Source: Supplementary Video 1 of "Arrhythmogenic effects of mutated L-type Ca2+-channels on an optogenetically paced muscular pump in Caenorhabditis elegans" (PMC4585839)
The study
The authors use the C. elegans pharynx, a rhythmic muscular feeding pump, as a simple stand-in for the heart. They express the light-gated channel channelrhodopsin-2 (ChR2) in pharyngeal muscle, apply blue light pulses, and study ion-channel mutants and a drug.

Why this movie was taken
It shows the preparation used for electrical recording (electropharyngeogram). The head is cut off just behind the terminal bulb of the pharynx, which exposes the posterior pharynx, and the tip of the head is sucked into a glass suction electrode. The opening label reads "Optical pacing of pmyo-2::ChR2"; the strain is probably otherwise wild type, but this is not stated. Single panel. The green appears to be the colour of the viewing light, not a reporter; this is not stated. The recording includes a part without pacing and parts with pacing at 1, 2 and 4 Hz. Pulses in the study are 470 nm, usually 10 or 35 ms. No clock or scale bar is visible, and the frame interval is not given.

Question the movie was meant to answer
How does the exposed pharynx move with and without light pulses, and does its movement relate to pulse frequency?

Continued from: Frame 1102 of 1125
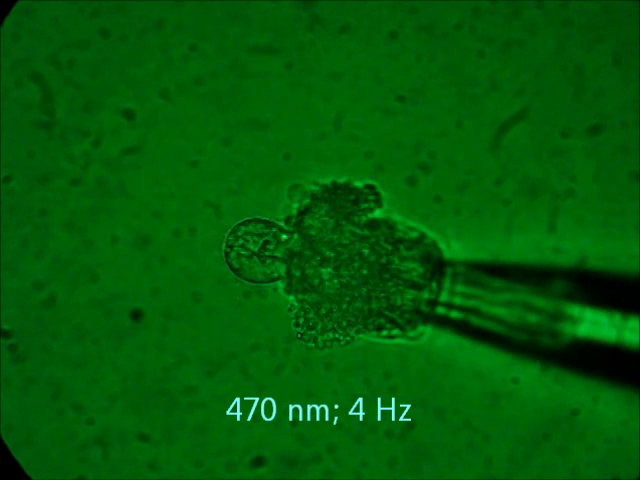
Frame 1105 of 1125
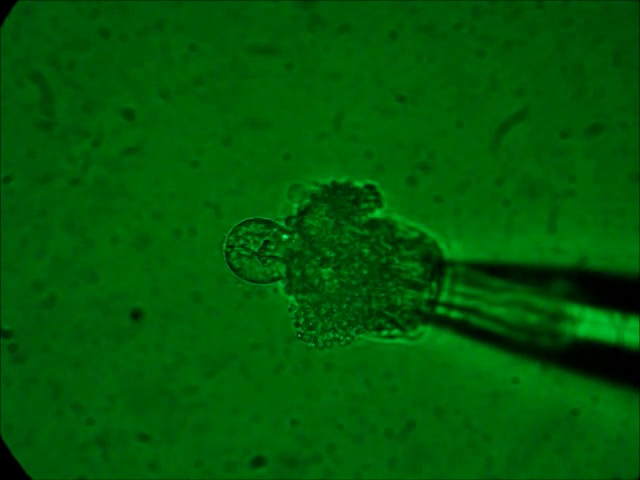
The pharynx is probably resting as the 4 Hz section ends. The broad, branched grinder figure of frame 1102 persists through 1105 with no clear movement within the terminal bulb, and the neck, surrounding tissue and head tip in the electrode also hold still. The muscle therefore seems to be relaxed, with its membrane repolarised and radial fibres slack.

The label disappears after frame 1102 without any jump in the tissue, so an edit here is unlikely. The irregular grinder form also held through the rest after 1 Hz, so it is probably simply one appearance of relaxed muscle.

ChR2 currents decay within tens of milliseconds once light stops, so light-driven pumping should end almost at once. The last stroke was near frame 1097, and by 1105 more than one 4 Hz interval has passed without another, so this stillness is slightly longer than the normal pause between beats and fits the end of pacing. Since beats also failed earlier in this section, so short a pause does not prove it.

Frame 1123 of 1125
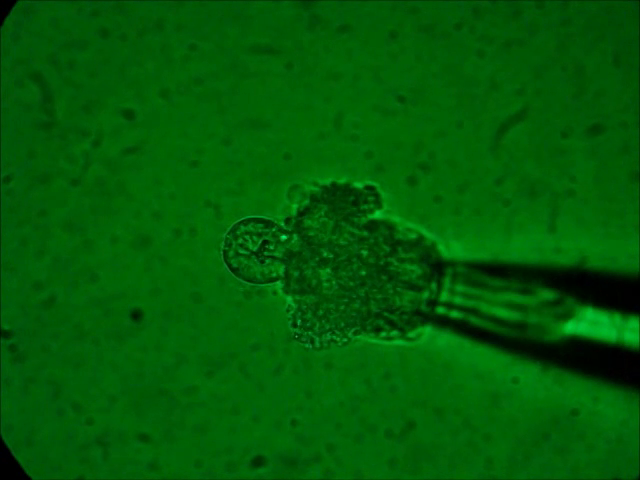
The pharynx stays at rest after the 4 Hz section, while the whole preparation shifts slightly out of the electrode. The grinder keeps a dark, branched form, somewhat more compact and star-like by 1123, and the streaks of a contraction do not return. Meanwhile the terminal bulb and torn lower tissue ease backward, and the head tip's end sharpens and seems to sit slightly nearer the electrode mouth, mostly from 1117 on.

Both ends moving the same way fits altered suction or body wall tension better than pharyngeal shortening, and the gradual change of the grinder figure goes with that shift rather than with a stroke.

About three 4 Hz intervals pass here without a pump. As after 1 and 2 Hz, pumping stopped with the pacing label and the muscle shows no after-discharge, as expected once ChR2 current ends and each action potential repolarises itself. The stretch is too short to say whether slow spontaneous pumping would resume.

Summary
The pharynx is an electrically coupled muscle pump. From other work, calcium-dependent action potentials shorten its radial filaments, moving the grinder, and potassium currents end each beat. Here ChR2 in the muscle should let blue light start those action potentials.

Before pacing (to about frame 151) the terminal bulb was mostly still, apart from slow shifts and one irregular burst of at least three spontaneous strokes (113 to 127). Under the 1 Hz label it made ten strokes about 25 frames apart (177 to 403), then rested until the next label. Under 2 Hz it made twenty strokes about 12.4 frames apart (525 to 761), then rested to about 851. Under 4 Hz strokes came about every 6.2 frames (855 to 1097): about 36 clear ones in 40 beats, with one gap from about 1027 to 1053, after which they returned in step. No stroke followed the end of the 4 Hz label.

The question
The movie answers this well. Without light the exposed pharynx can pump on its own, but only in a brief, irregular burst before pacing; in the rests after each pacing section it was silent. With pacing, it pumped at an even beat whose intervals (25, 12.4 and 6.2 frames) stand in the ratio 4:2:1, just as the labelled pulse intervals do. The simplest reading is one pump per pulse at 1 and 2 Hz and nearly so at 4 Hz, which implies about 25 frames per second. Two things are not shown: no flash is visible, so delay from pulse to stroke cannot be measured, and the frame rate is inferred rather than given. Slow shifts of the whole preparation occur with and without pacing and are not evidence of pumping.

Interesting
First, the 4 Hz gap. About four beats fail to give a full stroke, the grinder stays in its relaxed form, and the rhythm then returns without a change of phase. This fits pulses continuing while the muscle failed to respond fully, perhaps because calcium channels had not recovered. I am moderately confident; a brief loss of light is the alternative. Recording the light pulses with the electropharyngeogram, and repeating above 4 Hz, would separate them.

Second, strokes are brief: the bulb is back near rest within about six frames, probably 0.25 s. In other work, light-driven contractions of pharyngeal muscle became very long when the neurons were silenced [PMC4791602]. The pharyngeal neurons may still help end each beat here, though pulses in that study were 200 ms rather than the 10 or 35 ms usual here. My confidence is low. Pacing with those neurons silenced, using the same short pulses, would test it.

Third, the head tip shows no clear movement with the strokes, while the bulb moves by about 5 to 10% of its diameter. The corpus may contract weakly, or its movement may be hidden in the electrode; confidence is low. Imaging calcium in corpus and bulb together during pacing would tell.

